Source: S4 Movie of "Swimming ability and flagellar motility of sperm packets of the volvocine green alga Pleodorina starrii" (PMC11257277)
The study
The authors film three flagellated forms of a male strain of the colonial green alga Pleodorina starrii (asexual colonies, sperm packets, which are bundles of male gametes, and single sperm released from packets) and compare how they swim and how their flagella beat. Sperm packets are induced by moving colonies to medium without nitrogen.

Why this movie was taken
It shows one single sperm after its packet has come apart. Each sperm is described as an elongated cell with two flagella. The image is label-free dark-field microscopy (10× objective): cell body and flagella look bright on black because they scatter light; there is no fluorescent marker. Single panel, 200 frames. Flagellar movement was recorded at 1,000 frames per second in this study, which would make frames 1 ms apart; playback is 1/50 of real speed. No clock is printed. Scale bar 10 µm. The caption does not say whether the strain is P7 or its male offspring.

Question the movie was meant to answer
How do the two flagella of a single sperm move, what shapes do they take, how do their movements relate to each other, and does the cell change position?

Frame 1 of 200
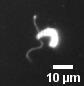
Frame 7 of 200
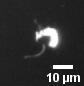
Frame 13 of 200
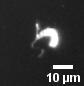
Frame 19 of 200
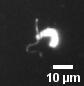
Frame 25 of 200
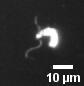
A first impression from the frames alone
The two flagella beat at different rates close to a 4:3 ratio, and their joint state recurs about every 81 ms. Seen: the upper flagellum starts a new arm near frames 6, 27, 48, 67, 87, 108, 128, 148, 169 and 189 (about 49 Hz). The lower one averages about 26.6 ms per beat (about 37.5 Hz). Near-step starts come near frames 6-10, 87-90 and 168-171, and frames 56 and 137 show almost the same pair of shapes. Known: Chlamydomonas flagella differ in intrinsic rate but normally synchronise, with basal coupling. Inference: coupling is too weak here for 1:1 locking. Steady drift would give a recurrence like this, but a 4:3 lock, with the two returning to the same relative phase, is also possible. Only about two and a half recurrences were recorded, so drift and lock cannot be separated.

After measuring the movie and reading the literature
One sperm's two flagella beat at unequal rates
In a single 0.2-second recording of one green-alga sperm, one flagellum beats about 49 times a second and the other about 37, so they are never in step one-to-one and return to a similar joint posture about every 81 milliseconds.

A volvocine sperm carries two flagella at one end. In single-celled Chlamydomonas such a pair normally beats in step. In this one sperm, over 0.2 s, it does not.

The upper flagellum starts ten arms at intervals of 19.0-21.5 ms (period 20.37±0.06 ms). The lower traces 7.5 turns with a period of 26.8±0.2 ms. Spectra agree: 49 and 37 Hz. In 9 of 9 upper beats the lower completes less than one cycle, 0.61-0.91. With 20 or more frames per beat, no repeated frames and an almost motionless body, sampling or drift of the image cannot cause this. The rate ratio is 1.30-1.32, bootstrap range 1.26-1.36. Four-to-three lies in that range but is not singled out.

The 81-ms return is real on average: frames 81 apart correlate 0.61, against about 0.16 one beat apart. Individual pairs vary, and frames 6 and 168 reach only 0.23. Four upper beats last 81.5 ms and three lower 80.4 ms, so independent oscillators would do the same.

Whether the pair drifts or locks at 4:3 is not decided. After each four upper beats the lower has gained about 0.07±0.02 cycle, positive in 6 of 6 overlapping comparisons, only about two of them independent. A lock with independent noise is disfavoured (p=0.003-0.03), but one with accumulating noise is not (p=0.59-0.66). Arc-based phases lost a turn and could not check the drift. A first hint of phase interaction weakened away from the body and did not beat its null. So absence of 1:1 locking is seen; weak coupling is inferred.

Cause is untested. In Chlamydomonas the trans flagellum beats 30-40% faster than the cis, and slips and drifts are described. The ratio here fits, but trans and cis cannot be told apart in this image. Contact with the glass may contribute, since the body moves under 0.15 pixel.

The paper already says the flagella 'did not synchronize' and gives about 25 ms for one beat. Its Fig 8E follows one flagellum, matching the lower one. Table 1 and Table S1 give one period per entry. Supplementary figure panels would not open.

What is left as new is a frequency mismatch measured in one cell. S3 is too slow and S5 cannot pair flagella. Seconds-long recordings of several free sperm with the eyespot or flagellar age identified would test persistence and cause.

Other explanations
1. True 4:3 lock. For: ratio within 2 SE of 1.333; accumulating-noise null not rejected. Against: slippage of one sign, 6 of 6 overlapping comparisons; bounded-noise lock p=0.003-0.03 in 4 of 4 overlapping regions. About 0.05.
2. A transient asynchronous episode in a normally locked cell. For: Chlamydomonas trans speeds up about 30% in slips. Against: slips are described as a whole number of beats before synchrony resumes, and no synchrony appears in 9 of 9 upper beats; 0.2 s cannot exclude it. About 0.3 as the reason for the mismatch; compatible with drift during the clip.
3. Surface contact, damage or nitrogen starvation slowing or speeding one flagellum. For: body moves under 0.15 px in 200 ms, as a stuck cell would. Against: the paper says free sperm barely propel themselves; no second cell to compare. About 0.25 as a contributing cause.
4. Aliasing, splicing or projection. Against: 20-27 frames per beat, no repeated frames, background speck stable to 0.02 px. Under 0.02.
Rivals 2 and 3 overlap with the main explanation, so the figures do not sum to one.

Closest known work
Nearest opened: PMC3973360 (passages), Chlamydomonas. Same: trans intrinsically 30-40% faster than cis; slips with trans about 30% faster; more drastic loss of synchrony as 'drifts'. Differs: vegetative cells with breaststroke beat, mostly 1:1 locked.
PMC7616080 (passages), Chlamydomonas ptx1 and wild type. Same: drifts as a tilted washboard from large frequency difference; a ratio near 4/3. Differs: that 4/3 compares modes (antiphase or slip with in-phase), not two flagella of one cell side by side.
PMC11098555 (passages), Chlamydomonas. Same: cis modelled at 45 Hz and trans at 65 Hz. Differs: studies the locked state.
PMC11257277 (source, opened): 'did not synchronize', no second rate found.
Abstract only: PMC4113993 (two Volvox somatic cells of different frequency, coupling falls with distance) and PMC9068220 (Phytophthora zoospores).
What is left as new: the two rates and their ratio in one symmetric-beating Pleodorina sperm.

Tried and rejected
Mutual coupling: lower intervals seemed to repeat in threes and phase difference explained 53% of the lower phase residual. This fell to 27% and 9% with regions further from the body, and an independent noisy oscillator reached the 27% in 12% of runs. Unproven; optical leakage is possible.
Upper intervals do not follow lower phase (R2 0.10, p=0.72, n=9).
Upper arm brightness does follow lower phase (R2 0.73, permutation p=0.016, n=10); one of several tests, perhaps body tilt; a lead only.
Exact 4:3: rejected under independent noise, not under accumulating noise.
Failed measurements: filtered-PCA phase for the upper (3.4 turns); lower phase from rows 54-68 (5.6 turns); lower phase from arcs (6.4-6.5 turns, losing a turn), so the arcs give frequency but do not independently confirm the drift.

